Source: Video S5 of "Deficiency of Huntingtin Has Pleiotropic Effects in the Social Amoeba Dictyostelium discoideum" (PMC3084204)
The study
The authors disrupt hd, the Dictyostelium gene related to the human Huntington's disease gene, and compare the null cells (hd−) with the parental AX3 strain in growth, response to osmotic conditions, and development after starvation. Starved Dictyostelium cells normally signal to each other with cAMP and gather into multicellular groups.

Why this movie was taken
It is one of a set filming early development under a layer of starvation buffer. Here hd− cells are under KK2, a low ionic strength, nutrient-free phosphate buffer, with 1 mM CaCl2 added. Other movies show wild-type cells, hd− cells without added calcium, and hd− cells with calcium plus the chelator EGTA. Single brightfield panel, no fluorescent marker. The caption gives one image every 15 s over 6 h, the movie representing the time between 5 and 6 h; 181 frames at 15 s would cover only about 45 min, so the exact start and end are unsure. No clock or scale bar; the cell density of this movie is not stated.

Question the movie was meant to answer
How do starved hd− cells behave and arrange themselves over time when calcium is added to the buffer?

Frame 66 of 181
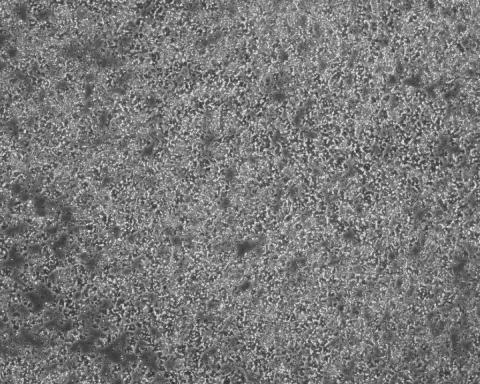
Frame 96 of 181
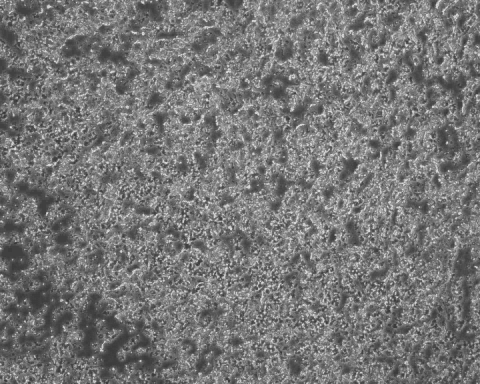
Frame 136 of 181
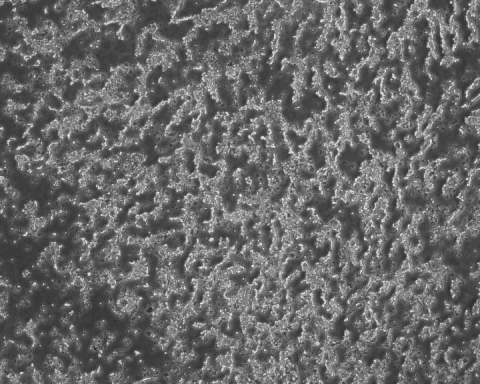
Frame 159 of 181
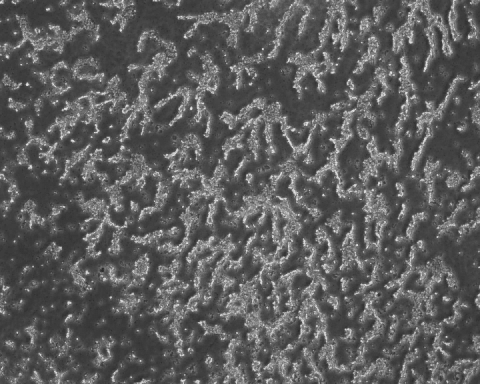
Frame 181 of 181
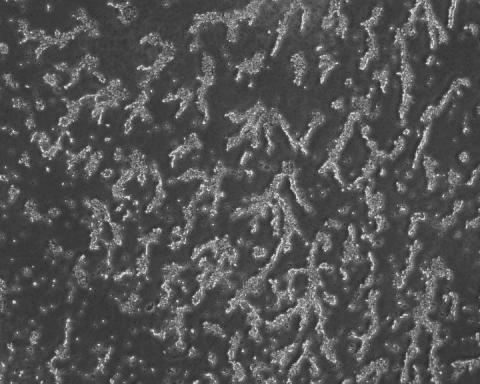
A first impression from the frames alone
Stream trees stall at heads that have no stream in front of them. The upper central fan and the small granular knot at the head of the lower fan barely move through the last 40 frames, while their branches shorten and draw in behind them. Bare ground widens on the source side of the upper fan, so the head is neither following a neighbour nor advancing up the earlier wave direction. The kymograph agrees: the upper edge of a nearby gap climbs toward the source until about frame 145 and then stays nearly level. The cells may have switched from following the distant source to local centres, or stream heads may lose guidance once isolated (inference). In wild type, secreted counting factor is known to promote stream break-up and limit group size, so altered counting or adhesion is one candidate.

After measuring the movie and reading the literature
Broken stream pieces shrink from behind while waves pass
In one movie of huntingtin-lacking amoebae given calcium, most front ends of the broken streams stay put while their rear ends pull in, and rhythmic waves of cell movement keep arriving from the same side, so the stalled pieces do not appear to have become new signalling centres.

Starved Dictyostelium cells crawl towards pulses of cAMP and form streams. In this movie of huntingtin-null cells given calcium, the first reader saw two branching pieces whose front ends stood still over bare ground, and suggested that cells had turned to local centres or lost guidance. cAMP, adhesion and counting factor were not measured here, so cause stays untested.

The stall is partly confirmed. No repeated frames or stage drift were found. The upper fan's front does not advance; it withdraws about 8 px between frames 151 and 181 while its fingers draw in. The lower knot also stays put, but cells joined it to the fan above until about frame 170, so it was bare in front only briefly. Over the last 20 frames, 22 of 37 source-side tips stayed within 2 px, 9 advanced and 6 retreated, while 24 of 33 rear tips advanced. Stalling is thus common but not universal. Nor is it a late switch: edges facing gaps did not advance on average from frame 106 onward.

The proposed causes fit poorly. Waves of cell movement, period about 11 frames, cross the field from the upper right until the end, above a shuffled control, though with falling agreement. When the wave was fitted only to cells outside the fans, 12 of 14 blocks in the upper-fan area and 18 of 20 in the lower stayed within a quarter cycle of it. That is what the first reader named as a refutation, with movement standing in for cAMP. The head and knot alone gave no clear rhythm, but a third to a half of equally small areas elsewhere gave none either, so a failure of front cells to respond cannot be excluded.

Wild type does not separate the strains. Along its wave direction 0 of 4 source-side tips advanced, although one isolated stream moved 13.5 px obliquely. Ordinary geometry, where a front is exposed only because its cells lagged, together with compaction, may be enough.

What remains is modest: streams break, and pieces contract from the rear while outside waves go on. The paper already reports short streams that break and re-form, with this field in Figure S2B, and weak late adhesion in Figure 7, under other conditions. Stream breaking into small mounds is known from tert KO cells and late waves in streams are known. The front and rear measurement and the waves across broken pieces are the only additions, from one movie.

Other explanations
1. Heads became local centres. For: still heads, branches drawn in. Against: 30 of 34 fan-area blocks keep the outside wave's phase. A centre locked to the outside rhythm would look alike. About 0.1.
2. Isolated heads lose guidance. Against: waves persist in the fan areas, and exposed fronts were equally static from frame 106. For: no rhythm resolved in the head areas themselves, an uninformative test. About 0.15.
3. Altered counting factor: untested in this movie; breaks streams in tert KO (PMC6592521). About 0.15 for the breaking.
4. Ordinary geometry and compaction: an exposed front is by selection one that lagged. For: wild type shows it too, 0 of 4 tips advancing, gap-edge rates -0.03 to -0.08 in front against +0.13 to +0.25 behind. Against: one wild-type stream advances 13.5 px up-right. About 0.6 as a contributor.
5. Drift or display effect: drift not found; front result holds at two to three thresholds. Under 0.03.

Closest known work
Nearest: PMC3084204 (source; passages and figures opened), same cells and same breaking streams; left as new are only the front/rear measurement and the persistence of waves across broken pieces. PMC6592521 (opened, passages): tert KO streams break while aggregating, giving small mounds, with raised counting factor and low adhesion; also says mounds can develop from broken streams. Different gene; passages read give no front motion. PMC6478855 (opened, passages): waves persist in streams, periods fall to 2-3 min late, matching about 11 frames or 2.75 min if frames are 15 s apart; passages read do not treat disconnected pieces. PMC6408547 (abstract only): spontaneous centres at high density, the rival model. Searches found no later paper on hd- streams.

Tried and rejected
Windowed cross-correlation gave mostly zero displacement per window; only its mean direction (up and right) was used. Whole-component tracking kept 1-12 pieces; replaced by tip tracking. Several automatic edge traces followed the wrong edge while pieces were joined and were discarded. The wild-type wave fit for frames 141-180 was at chance (0.15 against 0.16), so late waves could not be compared between strains. My first reading, that wild type lacks the stall because one stream advances, was narrowed: that stream moves only 2 px along the global wave direction, and 0 of 4 wild-type tips advance.

